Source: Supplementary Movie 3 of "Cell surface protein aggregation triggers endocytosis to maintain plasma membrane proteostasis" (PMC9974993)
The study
The authors add antibodies and other ligands that bind cell-surface receptors to cultured human cells, and test what happens to the receptors and the plasma membrane. The main antibody, BS4, is biparatopic: it has four binding sites and recognises two different sites on the receptor HER2.

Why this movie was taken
It is part of the live-cell description of the plasma membrane after BS4 is added. The cells are most likely SkBr3, a human breast cancer line rich in HER2; the movie's own caption does not name the line. Green is GFP-GPI, a GFP anchored to the membrane, marking the plasma membrane. Magenta is BS4 labelled with the dye DyLight-650, added at 3 µg/ml just before imaging began. One panel shows both colours merged. Z-stacks covering 3.6 µm were taken every 10 s for 30 min on an iSIM microscope; whether this view is one plane or a projection is not stated. Printed time is min:sec. Scale bar 5 µm.

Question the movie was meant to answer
How is the antibody distributed on the cell over time, and how does this relate to the behaviour of the plasma membrane?

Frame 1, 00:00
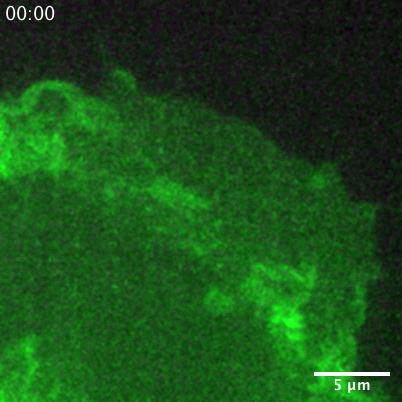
This is the margin of a cultured human cell, probably an HER2-rich SkBr3 breast cancer cell, at the moment it meets antibody. GFP-GPI sits in the outer leaflet of the plasma membrane, so its signal rises where more membrane is stacked or folded within the imaged depth. HER2 spans the same membrane; it has no known soluble ligand, and in other work it diffuses at the surface, internalises poorly and is often concentrated on ruffles and protrusions. BS4, with four binding sites for two different HER2 sites, could link receptors into extended networks rather than simple pairs. The experiment asks whether such crosslinking gathers HER2 into patches, and whether the membrane carrying it stays put, deforms or moves inward.

For now the membrane looks like that of a spread cell with an active border. A broad, evenly and dimly labelled lamella reaches the free edge, consistent with a thin, flat sheet. Behind it, brighter ridges and patches, and an arched fold at the margin, are probably ruffles where membrane doubles up, although one frame cannot show them moving. No BS4 signal is distinguishable on the cell, as expected if binding has barely begun, so this serves as the near-baseline membrane state.

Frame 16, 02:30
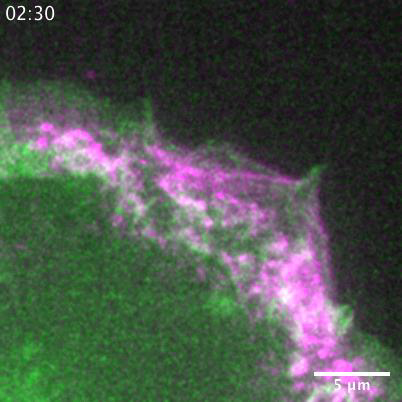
BS4 loads onto HER2 just as the cell's margin sweeps inward, so the moving membrane carries the antibody with it. BS4 becomes detectable on folded membrane around 00:30-00:40. By 01:20-02:00 it also spreads over the thin lamella, with at least as much BS4 per GFP-GPI signal there as in the folds, so this lamella is not short of HER2. Near the arch, a GFP-GPI-rich ridge, probably a ruffle or folded-back lamellipodium, travels about 3.5 µm toward the cell body by 02:30, at roughly 1.5 µm/min, and BS4 rides on it at the same speed.

From about 01:20 the protruding lobe retracts a few micrometres, leaving concave borders strung from a pointed tip. That suggests tension between points still held to the substrate, probably from actomyosin contraction, though actin and adhesions are unlabelled. As the lobe shrinks, its evenly spread BS4 crowds into streaks along the retreating border and patches behind it. Binding continues meanwhile, and crosslinking may help hold the patches together. The arch ridge was already moving in before BS4 was detectable, so this movement does not seem to need antibody.

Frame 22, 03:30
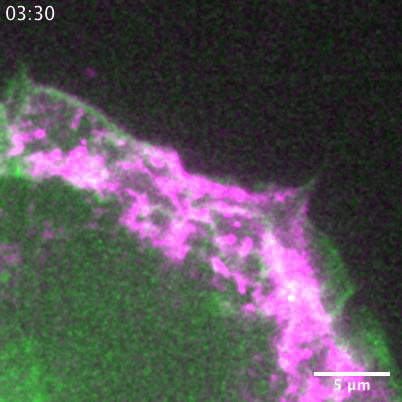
The inward sweep is now packing BS4-bound HER2 into two places. Behind the margin, BS4-loaded folds move a further 2 µm or so toward the cell body, at about 2 µm/min, and their fine mottling crowds into compact clumps. BS4 left along the retreating border thickens into a nearly continuous belt. Membrane flow can therefore gather the antibody by itself; crosslinking by four-site BS4 would probably help the clumps hold together, but the frames do not separate the two. The clumps could be surface patches or early invaginations.

GFP-GPI does not simply follow: a ridge rich in it but poor in BS4 stands behind the tip by 02:50, then travels inward and gains BS4, as another ruffle folding back would. The tip itself draws back about a micrometre, leaving a thin thread, probably a retraction fibre still attached to the substrate.

From about 03:00 the flank beside the tip pushes out a fresh lamella carrying GFP-GPI but little BS4, where the earlier lamella had carried both. HER2 swept rearward has evidently not moved back into it yet. This protrusion favours local edge cycling over wholesale collapse, even as the neighbouring lobe pulls in by 03:30 with a sharpened, perhaps folded rim.

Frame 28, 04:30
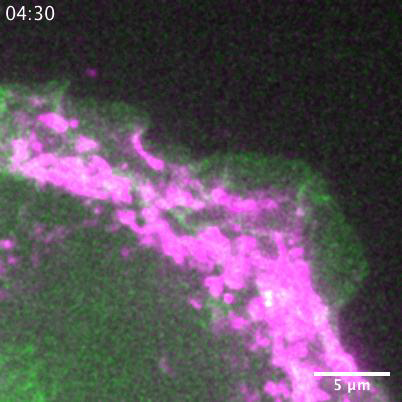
The cell margin has switched from retraction to protrusion, and its new membrane is poor in BS4. From about 03:40 the flank sheet grows and fresh lamella emerges along the concave border, engulfing the pointed tip and advancing roughly 2 µm past the old edge. Actin polymerisation probably drives this. The switch is local: the neighbouring lobe farther along the flank withdraws by 04:00, while the arched rim on the other side, sharpened at 03:30, folds inward by about 2 µm. BS4 collects on this rim as it moves, so a second inward sweep repeats the first.

GFP-GPI fills the new sheet with only about half as much BS4 per GFP-GPI signal as the earlier lamella held in the same place at 02:00, so thinness alone does not explain the difference. Antibody presumably remains in the medium, so the sheet probably has little accessible HER2 because much of it has been swept back. The BS4 belt stays behind and breaks into streaks, and deeper clumps crowd into a more continuous band bordering the cell body. This inward transport resembles receptor capping, which another HER2 biparatopic antibody produces on SK-BR-3 cells within 5-15 min (PMC10011572). Internalisation cannot be judged here.

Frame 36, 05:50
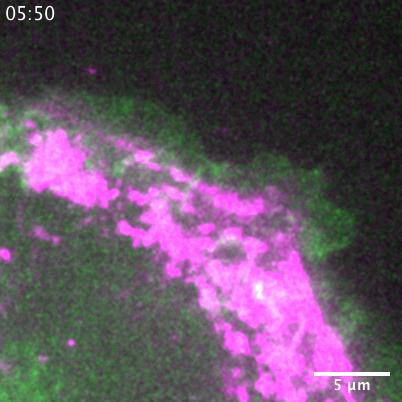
Crosslinked HER2 is consolidating into larger assemblies as the second inward sweep reaches them, while the membrane beneath and around keeps remodelling. The rim that folded in near the arch continues toward the cell body at a little over 1 µm/min, and the BS4 it carries runs into the patches there. These draw together into one compact mass, and a gap opens between it and the rest of the band. Nearer the margin, the separate streaks line up into a narrow belt along the base of the lamella. Inward actin flow, plus linking of clusters that touch, would probably produce both.

Ahead of this belt the lamella stays rich in GFP-GPI and poor in BS4. It fills the notch at the old tip, but the flank sheet shrinks after 04:40 and turns ragged before pushing out a small lobe by 05:50.

Within the band, a BS4-poor space nearly 2 µm wide is clear by 05:40, bordered by BS4 and, on its outer side, strong GFP-GPI. It could be a ruffle closing into a macropinocytic cup or vacuole, or simply a gap between folds; sealing is not shown. Sparse BS4 puncta over the cell body could be endosomes or surface clusters.

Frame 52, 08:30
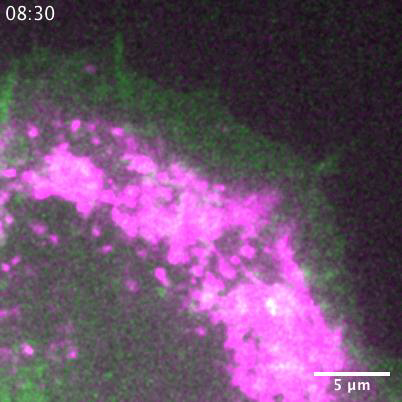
Crosslinked HER2 is condensing behind the margin while the cell keeps advancing membrane that carries little BS4. Leading lamella gains roughly 2.5-4 µm along much of the edge. The flank sheet first shrinks to a GFP-GPI-rich corner around 07:10-08:00, then smooths into a continuous border, with a thin spike, a filopodium or retraction fibre, farther along by 08:30.

The BS4 belt barely moves while spaces between it and the deeper band fill, so local coalescence and continued binding probably contribute more here than inward sweeping, though saturated display exaggerates merging. The separate mass rejoins the band by about 07:10, whereas looser, rounded clumps now divide the band's two dense portions. Within the lamella base, diffuse BS4 resolves into puncta by 08:30, suggesting that sparse HER2 there is also being gathered.

The BS4-poor space is gone by 06:20, favouring a transient fold or cup over a lasting vacuole. More BS4 puncta lie over the cell body, including one detached from the band's inner border; endocytosis is possible, but surface clusters remain equally plausible.

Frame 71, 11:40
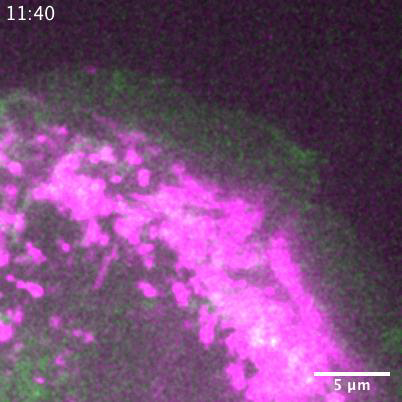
HER2 bound to BS4 is again being drawn inward as well as gathered, but more slowly than in the first sweeps, while the membrane ahead keeps cycling. The dense mass near the arched rim shifts about 1 µm toward the cell body over three minutes, and the looser region between the band's two dense portions largely fills by 11:40. Slow rearward actin flow probably contributes after the pause before 08:30.

At the lamella base, BS4 forms a short rod by 09:00-09:30, but mostly rounded clumps remain there by 10:40. Clusters may therefore join and separate, or lie on a transient fold. GFP-GPI ridges rise near the edge around 09:30 and 11:10. The rim pulls in near the arch while fresh, BS4-poor lamella spreads along the flank.

The band's inner border breaks into lobes, and larger BS4 clumps populate the cell body. A straight BS4 strand, absent at 11:10, begins at 11:30 and is roughly 3 µm long at 11:40. It could be a membrane tubule or a surface fold or protrusion; neither it nor the clumps establishes internalisation.

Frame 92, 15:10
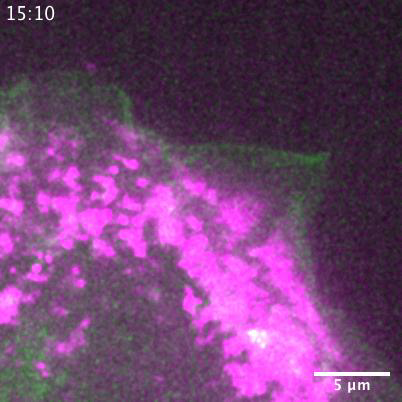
A new inward sweep carries crosslinked HER2 near the arch while the lamella completes another cycle of advance and collapse. From about 12:20 to 15:00 a GFP-GPI-rich ridge there moves some 3.5 µm toward the cell body at about 1.5 µm/min, and the dense BS4 mass shifts with it, its inner border by roughly 2 µm. Membrane and antibody therefore move together, as they did in the first minutes. The mass splits into angular clumps as the BS4-poor area on its body side fills, so consolidation is reversible, at least at this scale.

The flank sheet raises a GFP-GPI-rich ruffle around 12:20-12:50 and smooths by 13:20. By 14:40 its edge withdraws about 3 µm, leaving concave borders around a corner that stays put. As at 02:30, contraction between adhesions is the likely cause. The flank BS4 belt barely moves, so this retraction takes up mainly BS4-poor membrane.

The strand lengthens to at least 4 µm by 12:00, shifts about 3 µm deeper within half a minute, then breaks up after 12:20. That is several times faster than the ridge, which favours a motor-driven tubule over a fold in surface flow, without proving it. Rounded BS4 profiles with paler centres appear over the cell body by 14:40-15:10; they could be vesicles or surface cups.

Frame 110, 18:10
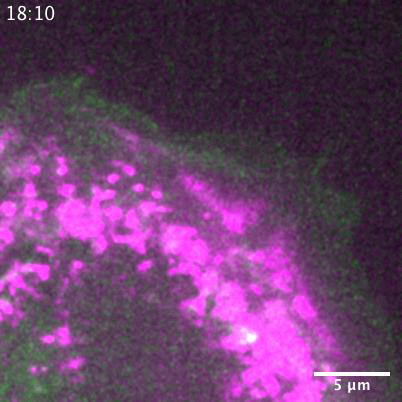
The lamella finishes collapsing and then rebuilds, while crosslinked HER2 behind it keeps sorting into discrete assemblies. Until about 17:10 the border between the arch and the corner pulls further in, narrowing the corner to a GFP-GPI-rich spike, probably a retraction fibre. One side of the corner is already filling out by 16:10-16:40, and by 18:10 fresh, BS4-poor lamella lies roughly 3 µm beyond the old concave edge. Actin-driven protrusion therefore persists despite heavy crosslinking.

Behind the arch, a branched BS4 network gathers into a compact mass about 3 µm across, with separate rounded clumps ahead of it. BS4-poor gaps open in the flank band, and its outermost belt becomes patchier, so gathering and separation continue side by side. A round punctum, if it is the same one throughout, moves about 2 µm deeper over the cell body between 16:40 and 17:40. An endosome or a surface cluster in rearward flow would fit. A persistent spot in the flank band, rich in both labels, looks ring-like at 17:40, suggesting a membrane cup or vesicle, but folding remains possible.

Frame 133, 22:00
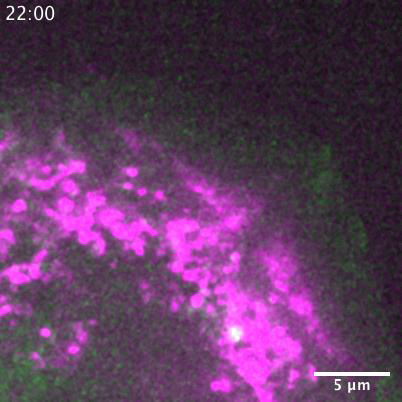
The cell rebuilds its lamella while crosslinked HER2 rearranges behind it, with little further net inward movement. Protrusion fills the notch beside the arch, and by 20:40 a smooth, BS4-poor sheet spans it. A faint GFP-GPI ridge near the flank edge at 22:00 is probably another ruffle. Some GFP-GPI dimming may be photobleaching rather than membrane loss.

Behind the arch, the compact BS4 mass joins its neighbours into an elongated band by about 18:50, which loosens into lobes by 22:00. The flank band also opens into smaller clumps, while its dual-labelled spot shifts about 1 µm inward. Yet several small puncta ahead of the arch band barely move, so uniform rearward flow cannot explain everything; local folding, anchoring and cluster contacts probably matter too.

Over the cell body, a hooked BS4 strand curls into a roughly 2 µm ring with a paler centre by 20:40, then becomes lumpier. This could be a closing membrane cup or fold, but sealing is not shown.

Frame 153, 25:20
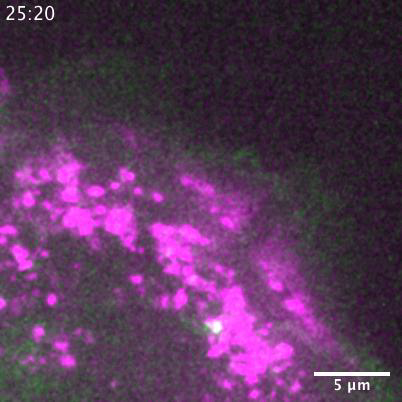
Crosslinked HER2 is drawing into more separate assemblies, with local inward movement resuming while the lamella partly retracts. Behind the arch, the lobed BS4 band splits by about 24:10 into two compact masses, each roughly 2 µm across. The flank band first loosens, then tightens after 23:40 and moves about 1 µm inward, widening its gap from the outer belt, which barely moves. The whole BS4 signal dims by about a tenth, probably through bleaching, so the wider spacing is firmer evidence than the darker gap. The dual-labelled spot shifts about another 1 µm inward to the band's inner border. Different anchoring or local actomyosin pull would probably explain this uneven motion better than one uniform flow.

The flank lamella is broad at 23:10, but its edge then pulls in by a few micrometres, and short GFP-GPI-rich folds mark the rim between arch and flank by 24:50–25:20. Near the arch, faint, BS4-poor membrane advances instead, so edge cycling remains local.

Over the cell body, a BS4 strand becomes beaded by 23:10 and then shortens into clumps, while isolated puncta become clearer. Tubule fission or endosome formation is possible, but surface clustering would look similar.

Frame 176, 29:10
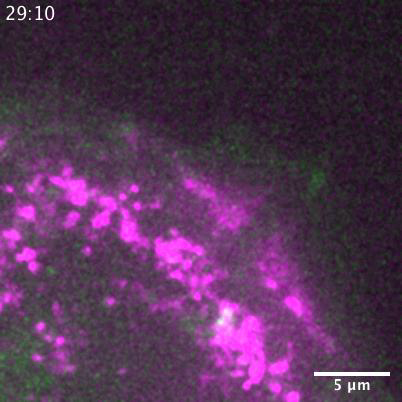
Crosslinked HER2 is being pulled apart as well as gathered, while the lamella runs through one more cycle. The two compact masses behind the arch persist until about 26:30. They stretch by 26:40, then shrink and fragment into a chain of smaller clumps by 29:10. At 28:30 a straight BS4 strand, roughly 1-2 µm long, joins two clumps. It may be a membrane tether or fold drawn out between separating assemblies; vesicle budding is possible but not shown. Consolidation is again reversible, perhaps because local cortical pull and membrane unfolding oppose cluster contacts, although continued dimming of BS4 makes clumps look smaller too.

The flank lamella pushes out a square, BS4-poor corner by 26:40, with GFP-GPI along its rim. The border beside it withdraws about 2 µm by 27:10, then creeps out again by a similar amount by 29:10, leaving a GFP-GPI-rich spot at the old tip. Lamella near the arch also retracts. The outer BS4 belt stays almost fixed throughout, so edge cycling remains largely uncoupled from it. The dual-labelled spot elongates and shifts somewhat under 1 µm back toward the arch, so its movement was not steadily inward.

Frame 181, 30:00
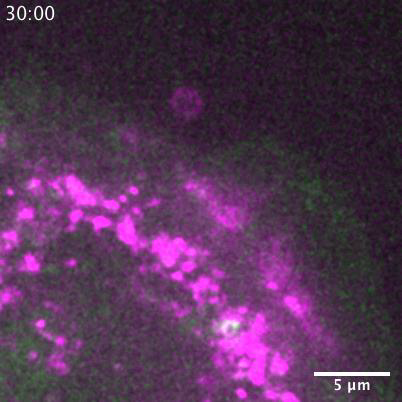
The cell ends the recording still rebuilding its margin, while its crosslinked HER2 stays mostly gathered in clumps behind it. From about 29:30 to 30:00 faint, BS4-poor lamella fills out around the GFP-GPI-rich tip and advances at least 1 µm along the flank, probably by renewed actin assembly. The outer BS4 belt hardly moves.

The dual-labelled spot rounds up into a GFP-GPI ring by 29:20-29:30, just over 1 µm across, and by 30:00 both markers surround its paler centre. This strengthens the case for a membrane cup or vesicle over a simple fold, though sealing is unproven. Over the cell body, one BS4 punctum stays near one place until 29:30, then moves about 1.4 µm, mostly inward, and slows again by 29:50, while nearby clumps shift little. Such stop-and-go motion fits motor-driven endosome transport better than shared surface flow.

A faint BS4 ring about 2 µm wide lies outside the cell at 30:00. A similar ring was drifting outside the margin at 28:10-28:20 and 29:00, so it is probably a floating antibody-coated vesicle or debris; this cell is not seen shedding it.

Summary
HER2 sits in a plasma membrane that actin and myosin probably keep reshaping, and four-site BS4 can link these receptors into networks. BS4 appears around 00:30-00:40 and by 02:00 covers the lamella as well as the folds behind it. The margin is then sweeping inward: GFP-GPI-rich ridges and the BS4 on them travel toward the cell body together at about 1-2 µm/min. By 03:30-04:30 this has crowded BS4 into a marginal belt and a deeper band, and new lamella advances beyond the belt carrying less BS4. A second sweep near the arch (03:30-05:30) and a third (12:20-15:00) carry more BS4 inward.

The margin keeps retracting and rebuilding, notably from 13:20 to 18:10 and 26:40 to 30:00, while the outer belt barely moves. Deeper BS4 fills a broad band by 11:40, then gathers and separates repeatedly into discrete clumps. Actin flow, cortical pull and cluster contacts probably compete. Puncta, transient strands and rings over the cell body suggest some uptake, but surface folds and clusters can look similar.

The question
BS4 starts out spread over the lamella and becomes strongly uneven, because inward-moving membrane concentrates it behind the margin. The matched position and speed of GFP-GPI ridges and BS4 are the main evidence. Lamella that regrows carries about half as much BS4 per GFP-GPI signal as before, while the belt and band stay bright. After 03:30 edge cycling is largely uncoupled from the outer belt, whereas deeper assemblies move, merge and fragment.

The antibody probably does not start these movements: the arch ridge moves before BS4 is detectable, and Supplementary Movie 2 shows this same cell raising inward-moving ridges and retracting its edge by 3-4 µm before antibody. This movie has no monovalent control, so it cannot show how much crosslinking adds. Internalisation is not established, because surface and internal signal cannot be separated. Total BS4 signal falls by about 40% after 11:00, and GFP-GPI also dims, probably partly from bleaching, so sparser clumps at the end are not by themselves evidence of uptake. Saturated BS4 also limits quantification.

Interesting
1. The outer BS4 belt stays almost fixed while deeper clumps move and a gap opens between them (22:00-30:00). Adhesions or ventral membrane could anchor that HER2. I am confident of the difference in movement, but not of its cause. Image paxillin and actin in TIRF, then inhibit myosin.

2. The first lamella takes up BS4 freely, but later lamella stays poor in it. HER2 was probably swept back and, once crosslinked, may be too large or too anchored to return. The change is clear and not due to thinness alone; its cause is uncertain. Compare tagged HER2 with BS4 and a monovalent fragment, use FRAP on both sides of the belt, and block Rac1 to test whether the sweep is needed.

3. A spot rich in both markers, followed from about 17:40, becomes a clear ring by 29:20-30:00, suggesting that GPI-anchored membrane is gathered with crosslinked HER2. I am moderately sure it is a cup or vesicle and unsure that it is sealed. Test with dextran uptake, an acid wash or surface quencher, and correlative electron microscopy.

